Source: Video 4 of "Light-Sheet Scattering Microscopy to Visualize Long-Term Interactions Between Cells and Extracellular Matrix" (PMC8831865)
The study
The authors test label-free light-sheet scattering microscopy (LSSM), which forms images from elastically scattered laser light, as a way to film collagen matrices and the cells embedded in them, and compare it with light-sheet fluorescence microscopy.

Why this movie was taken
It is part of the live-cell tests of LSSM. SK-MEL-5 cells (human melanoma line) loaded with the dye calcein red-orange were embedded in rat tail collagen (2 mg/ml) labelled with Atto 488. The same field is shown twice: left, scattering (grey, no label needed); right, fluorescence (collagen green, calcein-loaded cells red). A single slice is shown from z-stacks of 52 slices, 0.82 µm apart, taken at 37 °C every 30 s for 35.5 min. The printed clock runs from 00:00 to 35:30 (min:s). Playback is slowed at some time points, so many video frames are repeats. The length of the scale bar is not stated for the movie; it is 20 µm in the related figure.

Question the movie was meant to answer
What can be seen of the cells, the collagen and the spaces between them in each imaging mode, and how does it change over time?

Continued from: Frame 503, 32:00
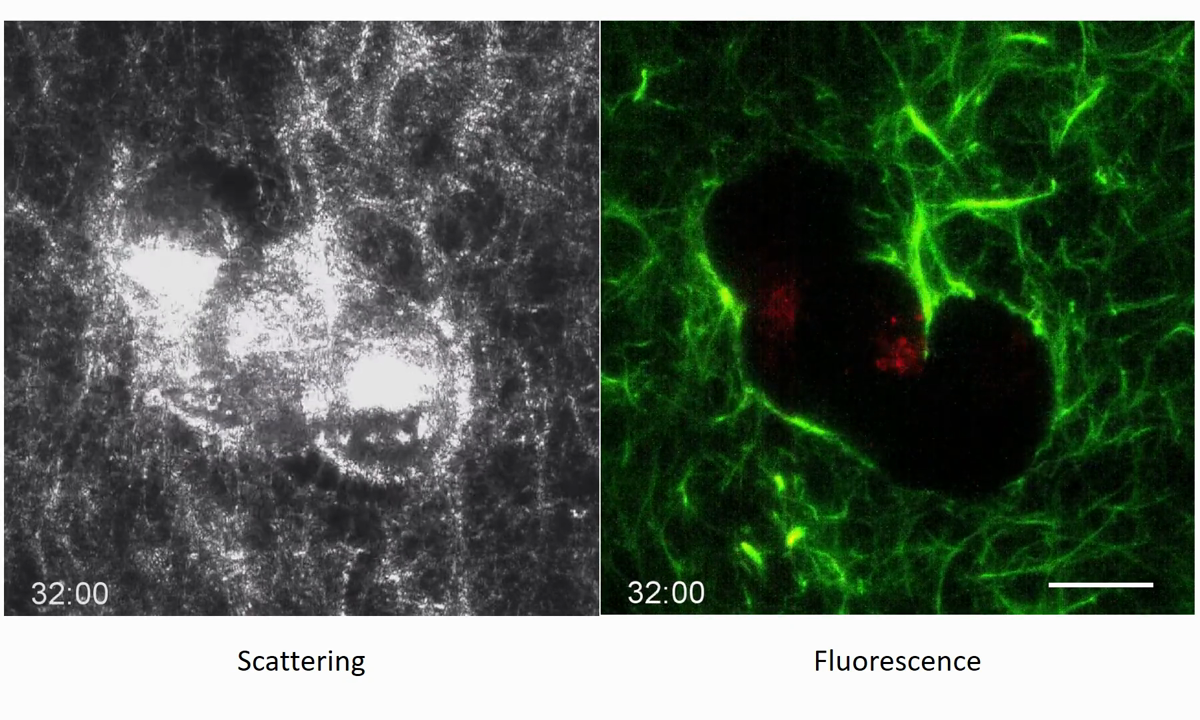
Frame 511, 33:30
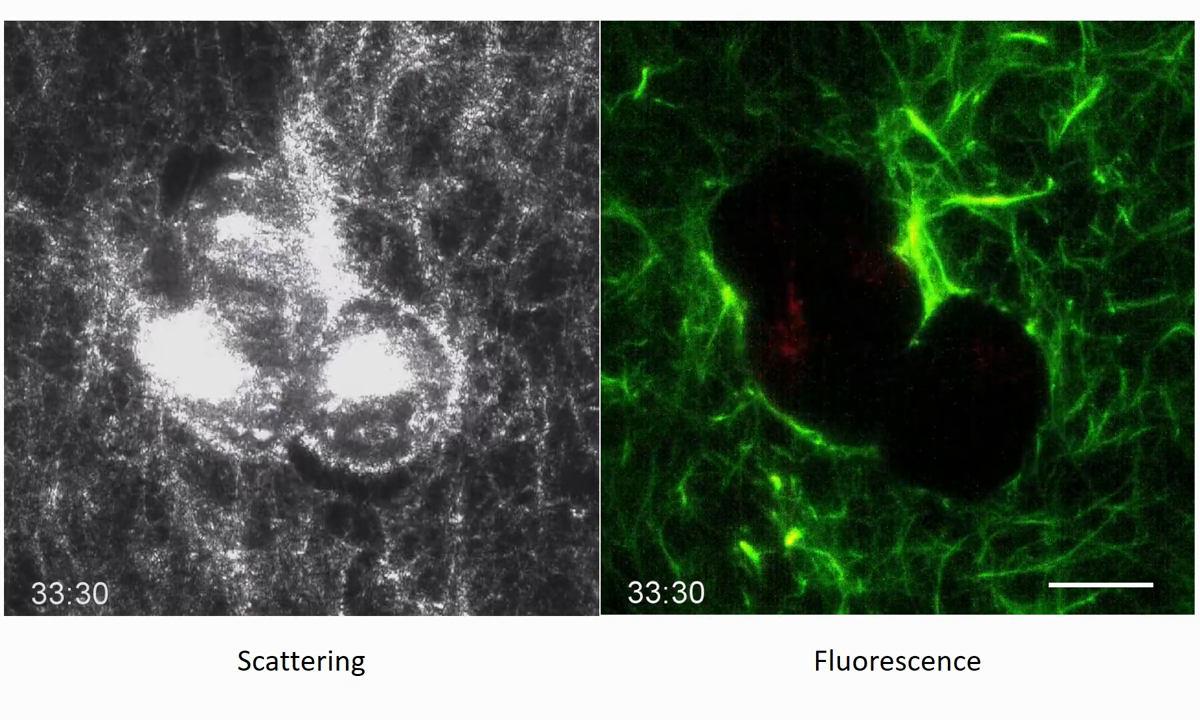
The upper and central melanoma cells are trading places inside their shared chamber. The upper cell's granular core slides roughly 15 µm down the outer wall, fastest after 32:30, while the central cell's core climbs about as far or farther along the collagen-lined side into the vacated space. Calcein specks climb with the second core, so the cell itself probably moves, rather than just its organelles, although rolling or depth changes could contribute. In a confined, fluid-filled space, one cell's advance may push its neighbour the other way.

The descending cell's trailing clear lobe shrinks to a small rimmed body by 33:00, consistent with bleb retraction. Another fine, straight strand crosses the dark pocket behind it, faint at 32:30, spanning about 11 µm at 33:00 and still visible at 33:30. It runs from the withdrawing cell side to the far collagen wall, which fits a retraction fibre, and fluorescence misses it. Collagen beside the rising cell bows outward and brightens into the notch, losing the indentation there, as expected from local compression. The calcein patch that rose dims, through dye loss or leaving the slice.

The lower cell barely travels. It rounds within a continuous bright rim as a fluid-filled crescent widens beneath it, which fluorescence cannot distinguish from the cell.

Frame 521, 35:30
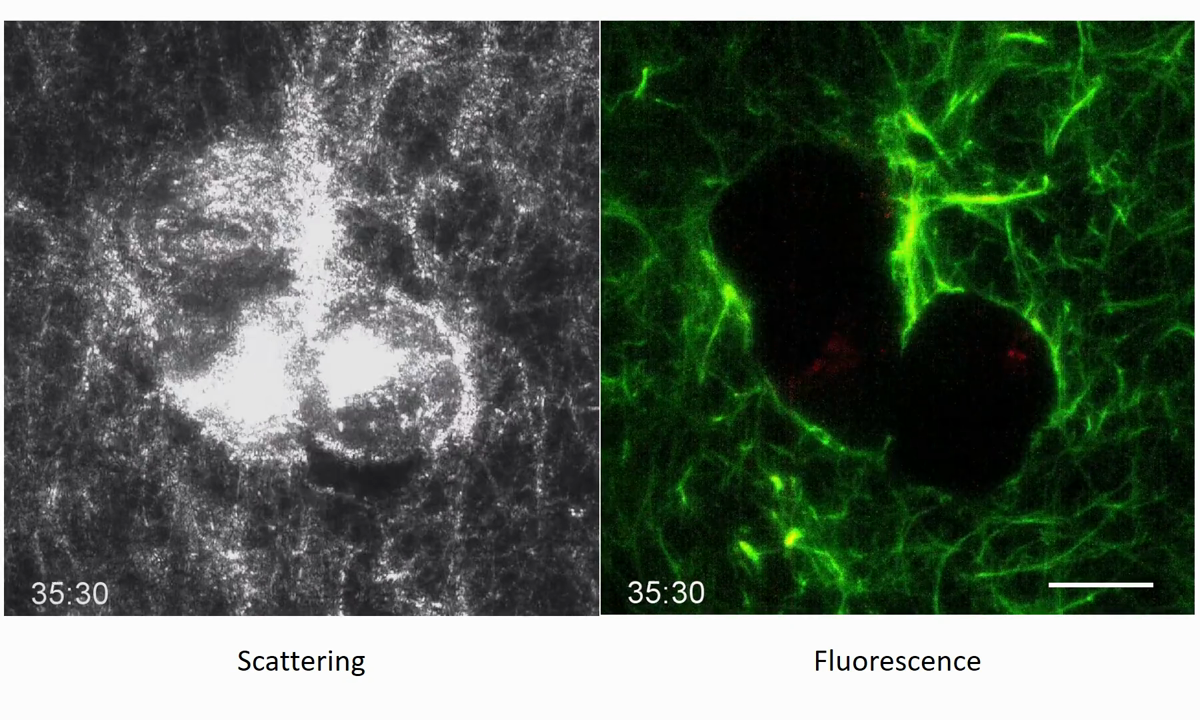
The three melanoma cells settle into new places, with the exchange at 33:30 completed. The descending cell's granular core slides about 11 µm along the lower wall toward the lower cell within a minute, then spreads up their contact; calcein travels with it, supporting movement of the cell body. The risen cell fills the dark pocket beyond it by 34:30 while its dense core disperses into layered granules, probably through spreading or rolling. A clearer lobe separates the two.

The collagen notch sharpens and its wall moves inward by 3–4 µm, consistent with elastic recoil as local pushing eases. The lower cell stays rounded, pressing its outer wall slightly outward; the crescent beneath nearly closes at 34:00 but reopens, so contact there is transient.

Organised movement to the end argues against early lethal injury, although stress blebbing remains possible. The cells mostly rearrange within spaces the matrix keeps open. Fluorescence best shows the collagen deformation; scattering distinguishes dye-poor cell material from fluid.

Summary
Three SK-MEL-5 melanoma cells keep moving inside a collagen network that yields locally but holds overall. At 00:00 they are round and filled with calcein. By 02:00–03:00 they separate into granular bodies and clear, dye-poor lobes, probably large blebs. The middle cell leaves the slice by 07:00, and fine strands bridge its empty place until at least 09:00. The upper cell's core then moves step by step into that cavity by 10:30, while a second body, perhaps the missing middle cell, takes the upper position. The cell in the cavity pushes beneath the third by 19:30. One of that pair swings toward the upper cell by 25:30, and the upper and central cells exchange places between about 32:00 and 35:30.

Round shapes and clear lobes fit actomyosin-driven blebbing and squeezing better than slow, spread-out crawling, although neither force nor actin is labelled. Collagen brightens and bows where cells press and sometimes moves back by 2–4 µm within minutes. The whole field also drifts by about 4 µm, mostly in the first 2–3 minutes; beyond that, distant bundles change little. The cells therefore mostly rearrange within existing or slightly enlarged spaces. Calcein falls to specks and faint patches, yet movement continues to the end. Cell identities remain uncertain because cells cross the slice.

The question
The movie answers it clearly for cells and spaces, and partly for collagen. Fluorescence shows dye-filled cells well at 00:00, but as calcein fades it merges dye-poor cell parts, clefts and fluid into one dark space (15:00, 25:30, 35:30). In those frames scattering still separates granular bodies, clear lobes, membrane rims and truly dark pockets. It also reveals fine strands that fluorescence misses: several at 07:00–09:00, one at 20:00–21:30 and one at 33:00, with spikes at 27:30. Fluorescence identifies collagen and follows its bending best; scattering shows fibrils too, but cannot assign them. One slice cannot settle depth. Shadowing may deepen some dark areas and probably cuts off the upper cell's calcein along a straight, fixed line.

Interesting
Calcein fades unevenly while the cells stay active and labelled collagen dims far less. This could mean leakage, efflux, bleaching or light-induced stress, with some dye held in vesicles. The loss is clear, the cause uncertain. Varying light dose, blocking transporters and adding a membrane-impermeant death dye would separate these.

Two cells swap places within one chamber (32:00–35:30). Confinement and fluid displacement may couple them, or adhesion may make them roll around each other. I am moderately sure of the exchange, unsure of the mechanism. Sparse nuclear labels tracked through the full stack would test it; blocking myosin II or cell adhesion would test the cause.

Ultrathin strands appear repeatedly where a cell edge has withdrawn. Those at 07:00–09:00 last two minutes; the one at 20:30 spans about 18 µm and shortens toward the upper cell by 21:30. In other work, migrating cells leave long, thin retraction fibres in their wake (PMC9786993). These strands could be such fibres, membrane tethers, nanotubes, filopodia or unlabelled fibrils. I am fairly sure they exist, unsure what they are. Membrane and actin labels with faster volumetric imaging would distinguish these.

